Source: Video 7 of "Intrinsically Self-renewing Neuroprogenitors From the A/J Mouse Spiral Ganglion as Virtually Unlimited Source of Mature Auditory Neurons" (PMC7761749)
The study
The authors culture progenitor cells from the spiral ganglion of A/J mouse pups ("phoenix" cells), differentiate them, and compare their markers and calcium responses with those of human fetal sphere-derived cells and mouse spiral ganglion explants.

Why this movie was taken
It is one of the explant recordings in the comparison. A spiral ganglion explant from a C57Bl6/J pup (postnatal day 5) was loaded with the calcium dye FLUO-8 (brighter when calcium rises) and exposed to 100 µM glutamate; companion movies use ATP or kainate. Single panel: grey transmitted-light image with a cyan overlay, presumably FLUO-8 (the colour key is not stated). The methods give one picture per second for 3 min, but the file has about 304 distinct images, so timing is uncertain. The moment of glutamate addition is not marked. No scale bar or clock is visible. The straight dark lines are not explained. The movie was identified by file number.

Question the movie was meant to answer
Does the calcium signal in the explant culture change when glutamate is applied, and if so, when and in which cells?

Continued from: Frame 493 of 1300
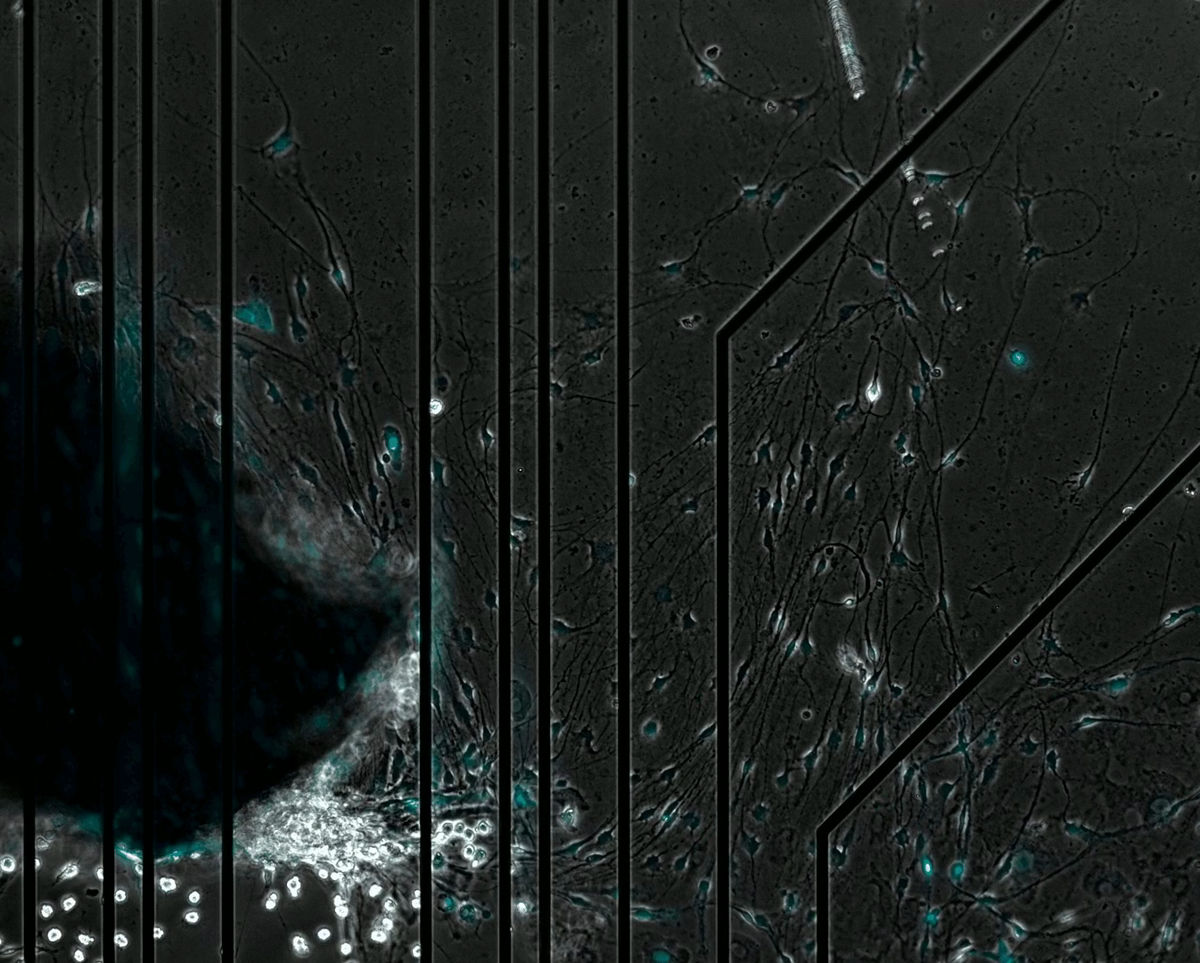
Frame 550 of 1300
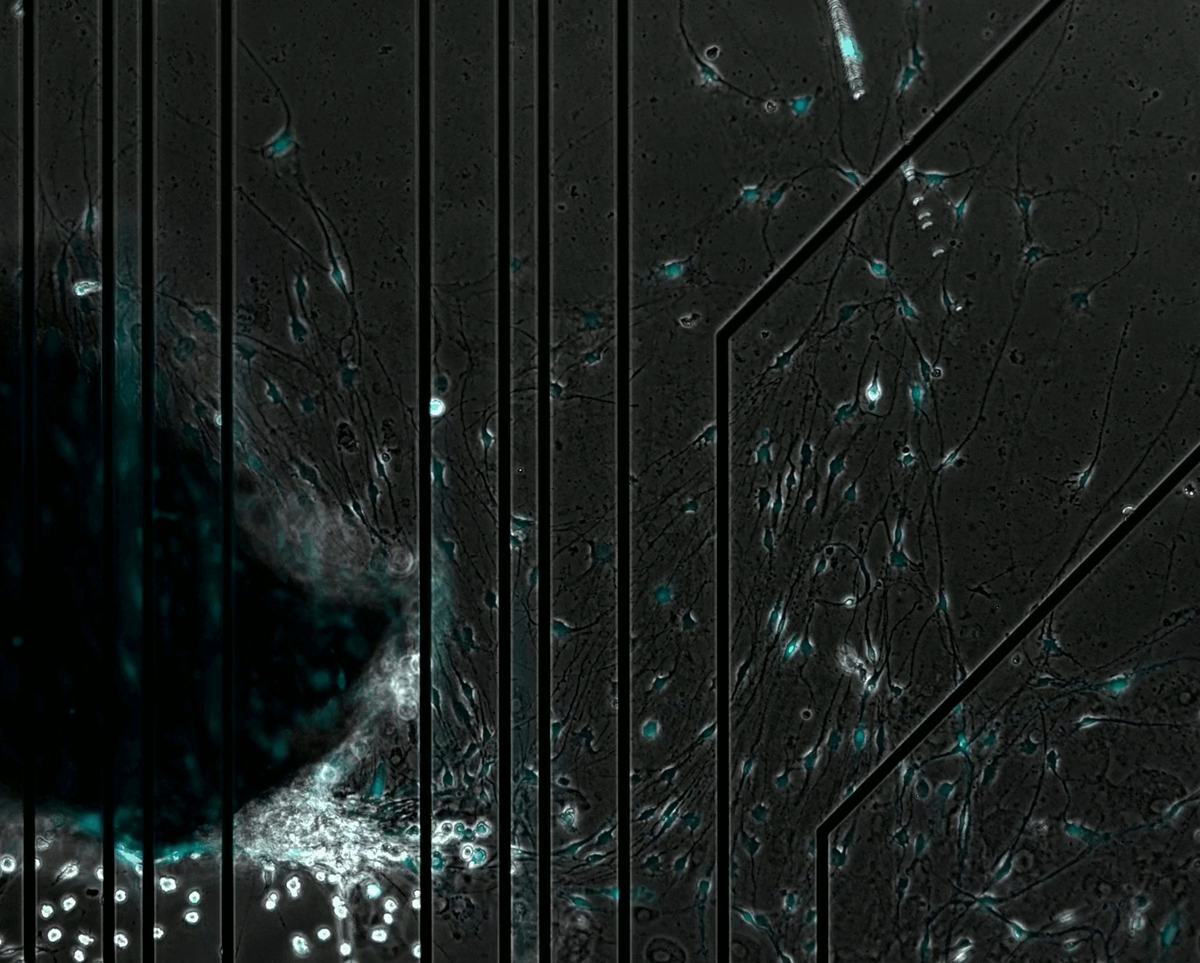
The cells that surged at 493 have failed, while calcium keeps rising gently in nearly all the others. By frame 503 the polygonal cell above the core is a ragged ghost, the oval cell near the tip a dark remnant, and the isolated round cell in the upper outgrowth a dark outline in its original place, so its high signal was a prelude to rupture rather than a stable plateau.

By 550 spindle-shaped cells across the central outgrowth, branched cells farther out and spots inside the explant all carry more presumed FLUO-8 signal. More than nine in ten intact cells are now above baseline, and the process-bearing cell above the core holds about four times its starting signal. This is a graded continuation of the rise begun at 301 rather than a new, simultaneous onset. It fits a stimulus that persists in the bath, such as glutamate acting on neurons and glia, or a stress that slowly defeats calcium pumps.

A small cell in the upper outgrowth now surges. So does a patch on the striped fibre, which had been gaining signal gradually and is probably a cell stuck to it.

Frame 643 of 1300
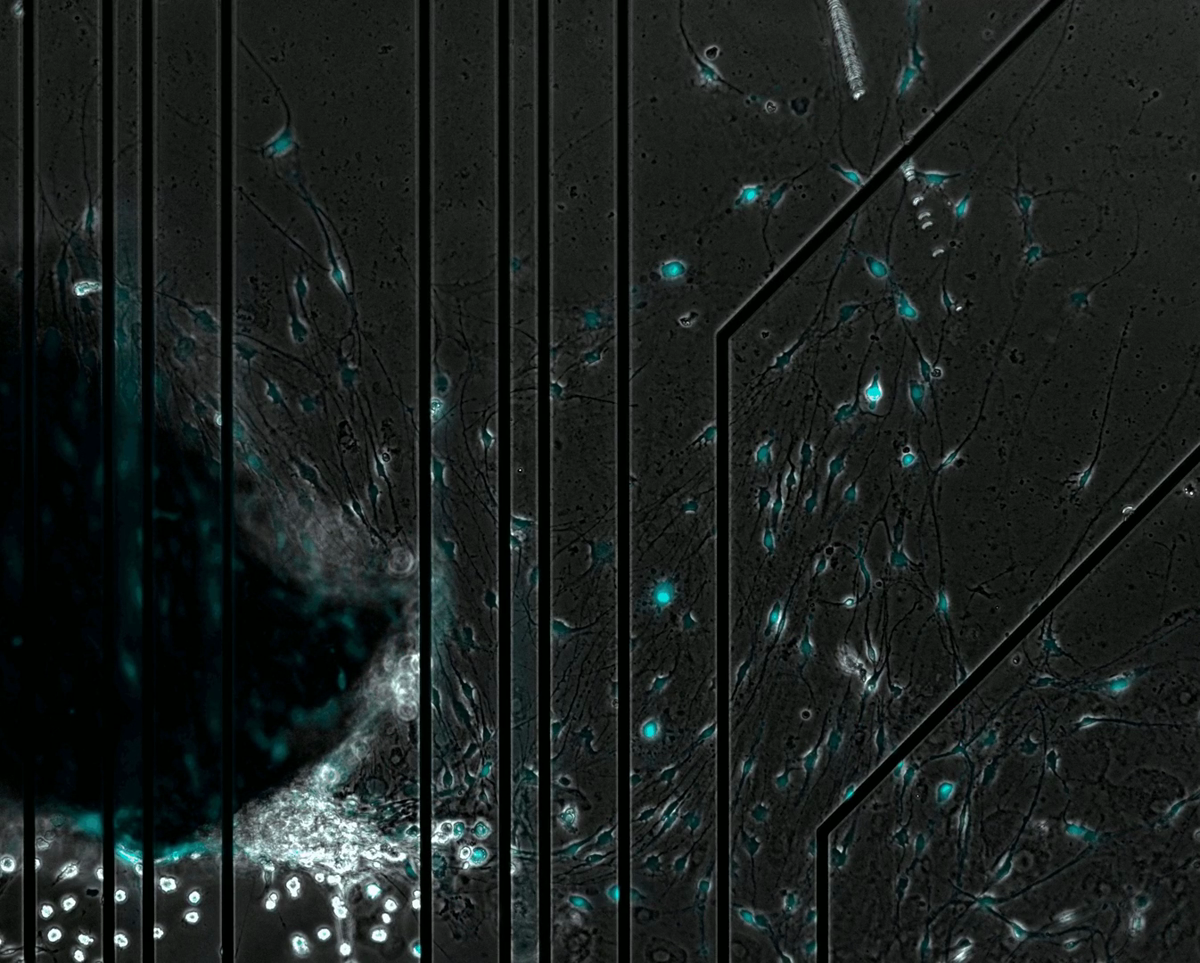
A subset of attached cells has now raised its calcium sharply, far beyond the slow rise in the rest. By frame 612 two compact cell bodies in the central outgrowth, a pointed phase-bright cell and about ten more in the upper and distant outgrowth reach the top of the range, roughly three times their signal at 597. They had already been climbing, so this is an abrupt second phase rather than a first response. Most spindle cells add little, and the process-bearing cell above the core rises only slightly.

The small upper cell that surged at 550 is now a dark remnant, and the patch on the fibre has gone in the same step, so surging again precedes dye loss.

This two-phase pattern resembles delayed calcium deregulation. In cultured cortical neurons held in 100 µM glutamate, individual cells abruptly lose calcium control at unpredictable times [PMC9313431]. It need not be the same process here: the responding cells are unidentified, and light, dye or osmotic stress could also push cells over a threshold one by one.

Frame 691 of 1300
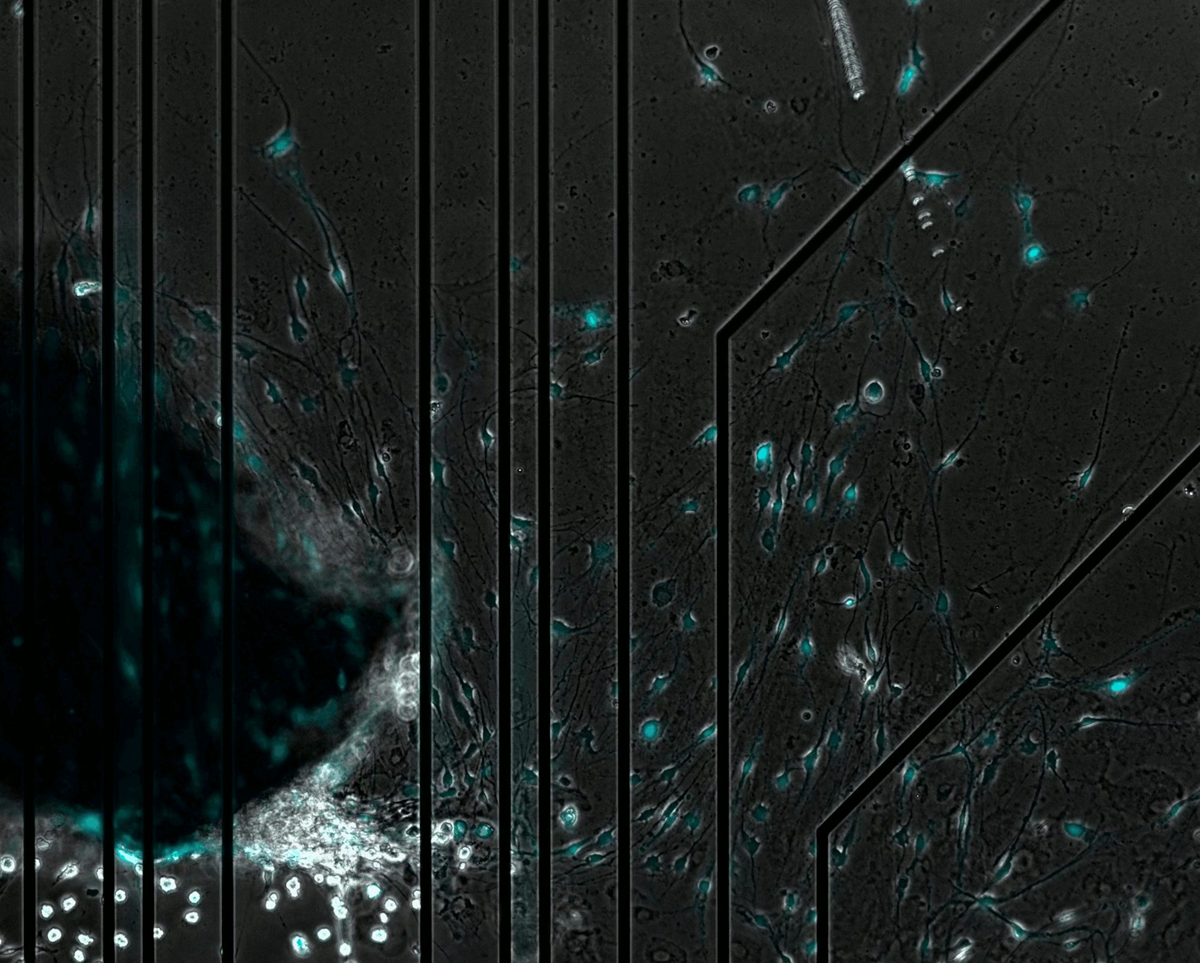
The brightest cells from the last step have lost their presumed FLUO-8 signal, suggesting that dye escaped through failing membranes rather than that calcium was simply pumped out. Between frames 643 and 651 about 17 cells fail, the largest loss in any step so far. A pointed, phase-bright cell in the distant outgrowth becomes a swollen, pale-centred ring, and others leave dark outlines or faint remnants in place. That sequence fits calcium overload followed by lysis, possibly glutamate excitotoxicity, although dye- or light-induced damage could do the same.

Other attached cells surge in the same step, including one beside the dense spindle group and one in the upper outgrowth, then hold to 691. The slow rise also continues in most intact cells. The process-bearing cell above the core now carries about five times its starting signal, so it is drifting upward rather than resisting.

Changes recur in steps about 50 frames apart with little between, because each image is held. Cells that seem to fail together may therefore have failed at different moments between two images.

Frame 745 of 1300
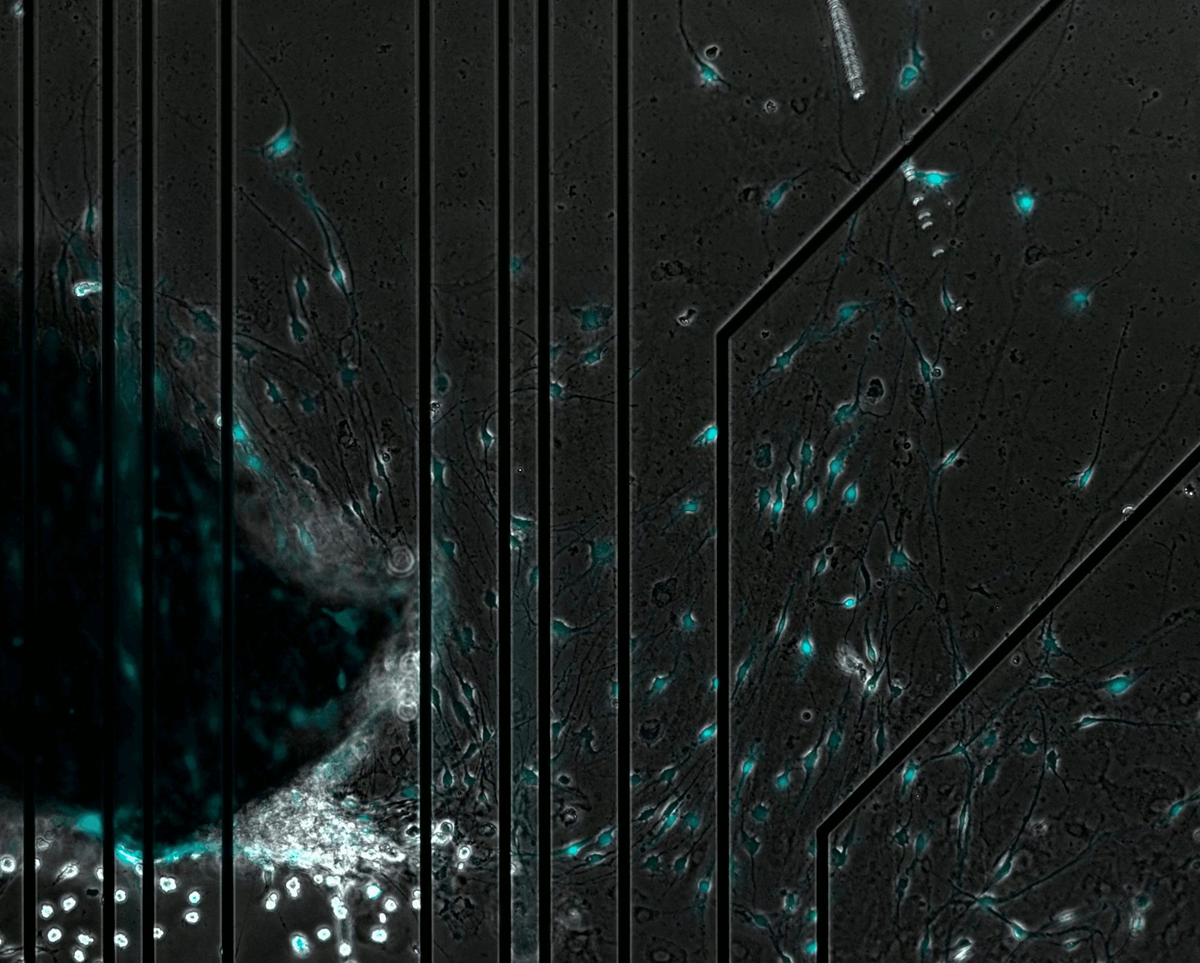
Cells in the outgrowth are failing one after another, and the pattern supports calcium overload followed by membrane rupture. The cell beside the dense spindle group and the round one in the upper outgrowth, both strongly lit at 691, lose their presumed FLUO-8 signal by frame 700; the first leaves a dark, ragged outline in place. The swollen, pale-centred cell collapses into a dark remnant, and several dimmer cells also lose dye. Meanwhile the upper cell's immediate neighbour surges, and several cells inside the spindle group brighten markedly. All then hold to 745, probably a repeated image.

One bright cell in the lower distant outgrowth dims by about 40% but keeps its shape. It may be clearing calcium, or its membrane may be starting to leak.

The process-bearing cell above the core keeps climbing, to about six times its starting signal, and most other intact cells rise too. Vulnerability therefore differs in timing more than in whether calcium rises. Excitotoxic glutamate entry is plausible, but light, dye or osmotic damage could also cause this staggered loss.

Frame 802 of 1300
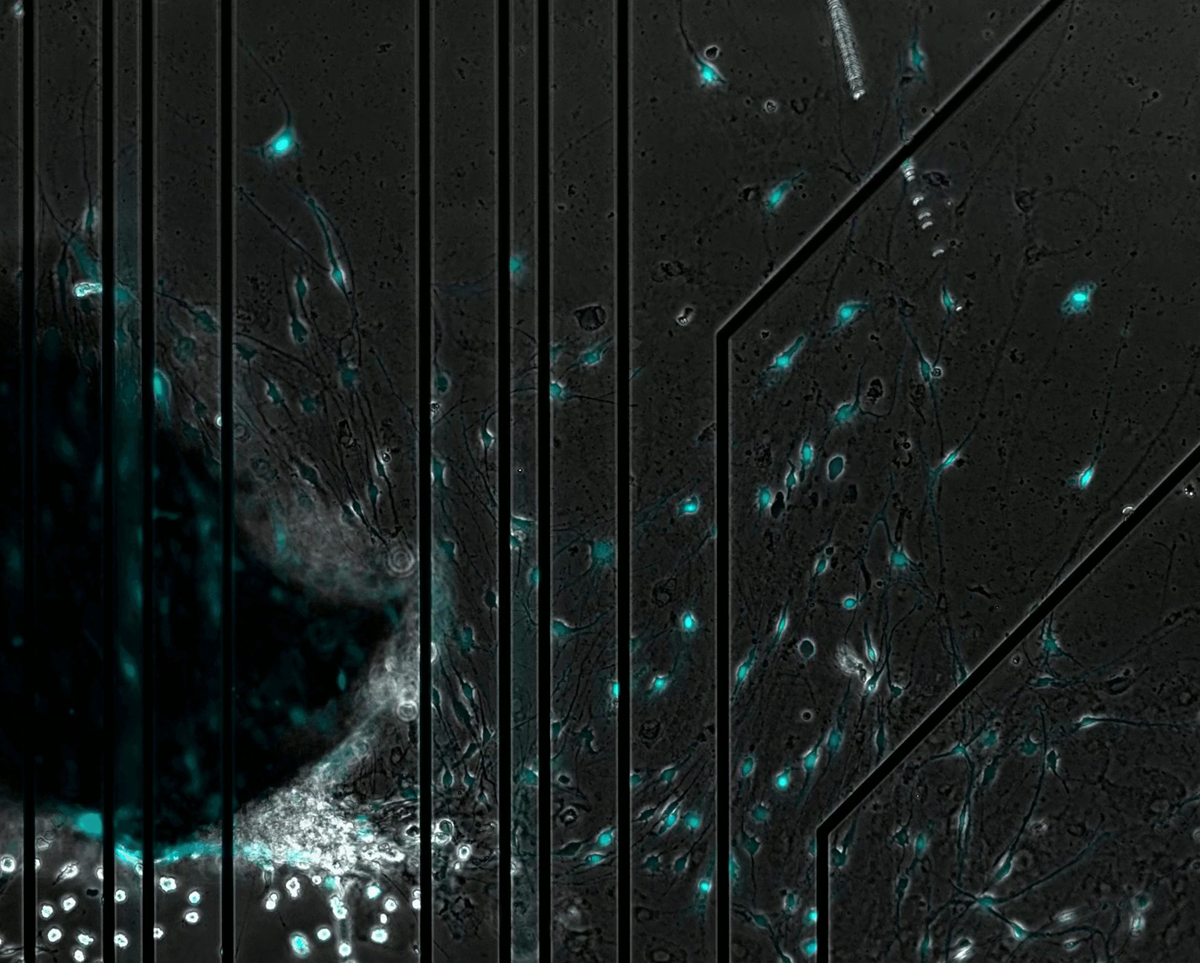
The cells are moving through the same injury sequence at different times, and the process-bearing cell above the core now surges after a long climb. Its presumed FLUO-8 signal jumps by about half by frame 755 and then sits at the upper limit of the display, so any further rise is hidden. In the same step the strands below its cell body break from the long cell beneath it, leaving a gap and a dark bead, so its processes are being damaged even though the body looks whole. An isolated cell in the far outgrowth and a long-process cell below it also brighten without moving.

Other cells lose dye in place. By 755, two spindle-group cells become dark ovals and a bright round upper cell leaves a ragged remnant. Their neighbour in the group peaks through 783, then by 802 is a smooth, dim, rimmed oval, linking high calcium to swelling and dye escape within one cell. The cell beside the beaded fibre also goes dark by then.

Sustained calcium entry probably overwhelms pumps and mitochondria until the membrane fails. Glutamate receptors could drive this in neurons, but deaths among spindle-shaped, probably glial, cells suggest a more general stress, such as dye, light or osmotic injury.

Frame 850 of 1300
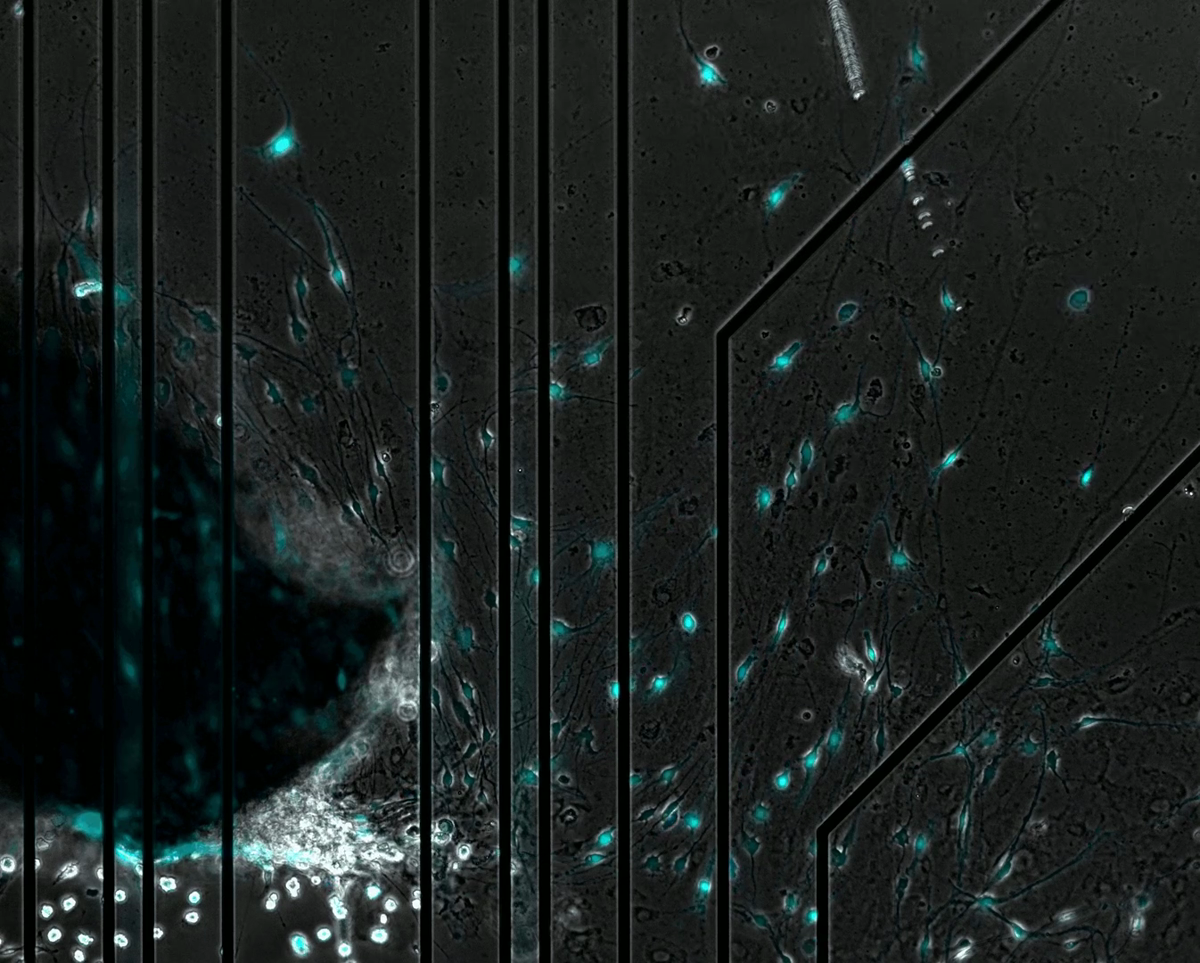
Injured cells continue from calcium overload to membrane failure, and the isolated cell in the far outgrowth that was bright at 802 is now a dim, rimmed oval. A strongly loaded cell at the upper end of the spindle group makes the same change, losing both presumed FLUO-8 signal and its tapered shape, and so does a bright cell on the core's upper rim. This looks like osmotic swelling: as pumps fail, ions and water enter, and dye escapes through the leaking membrane.

The ovals present at 802 in the spindle group have meanwhile collapsed into faint or dark remnants, so swelling appears to precede rupture. A compact cell nearer the explant goes from bright to remnant within the same step. All of this appears only at 850, after a held image, so its true speed is hidden.

The cell body of the process-bearing cell above the core stays whole with its signal at the display limit, but the far end of its upper process has become beaded, an early sign of neurite injury. Glutamate toxicity is possible, but a general injury still fits the mix of cell shapes.

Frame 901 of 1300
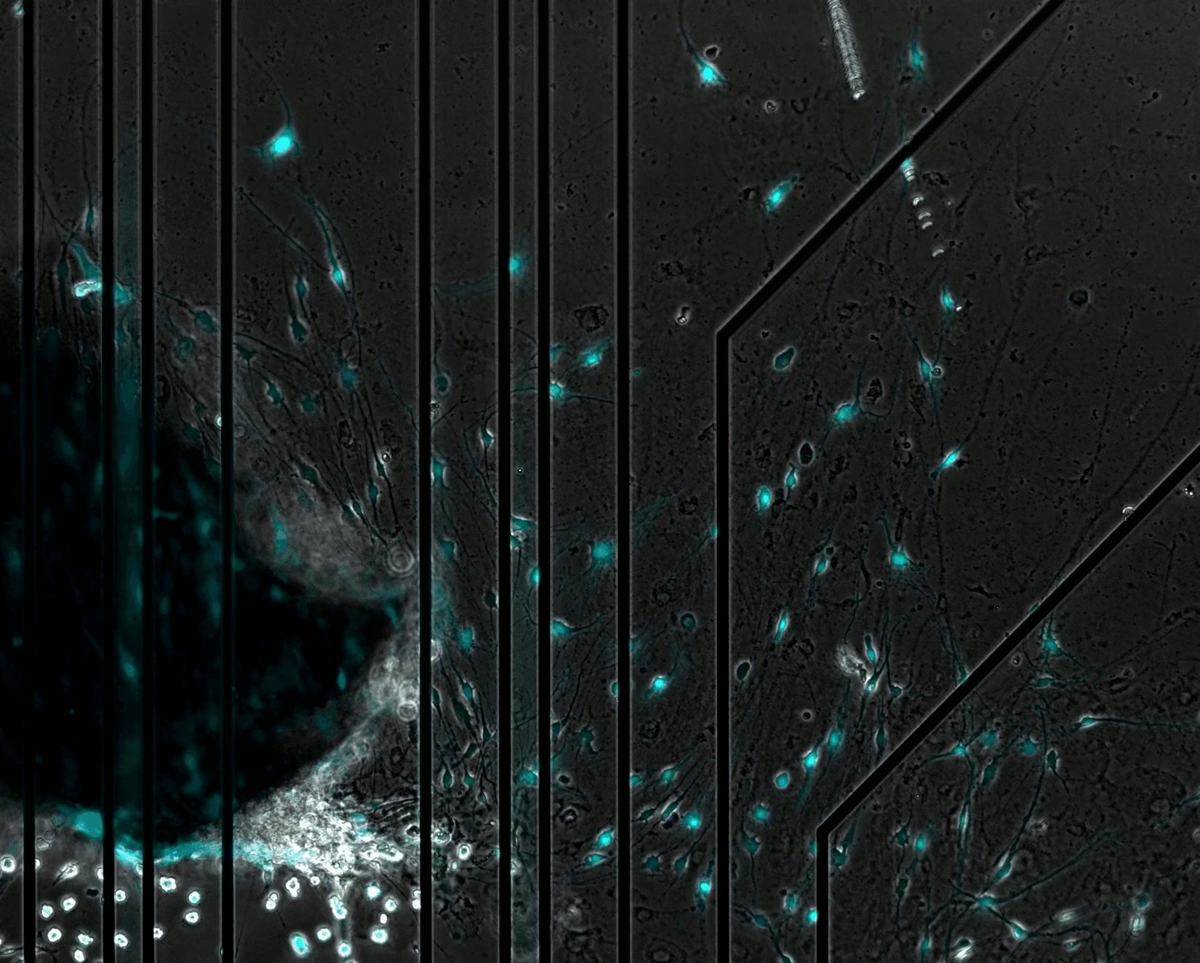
Calcium-overloaded cells keep progressing to lysis, and the two swollen ovals from the last step have completed it. The isolated far-outgrowth oval is now a dark remnant, and the one at the upper end of the spindle group has lost its presumed FLUO-8 signal almost entirely. A tapered, bright neighbour of the latter has rounded into a dim, rimmed oval, repeating the swelling stage. Two compact bright cells nearer the explant fade in place, while another in the far outgrowth vanishes, so it may have ruptured or detached. All this appears at 901, after held images.

Two spindle cells become dark ovals after their signal had already dropped by a quarter to nearly half between 802 and 850. Both were strongly loaded before that, so their modest signal just before failure probably reflects early leakage rather than low calcium.

The process-bearing cell above the core keeps a whole, bright cell body, but the outer part of its upper process is now a row of fragments. A long-process cell in the upper outgrowth remains bright. If these are neurons, their surviving bodies argue against a strictly neuron-selective excitotoxicity and favour a general injury, though glutamate could still contribute.

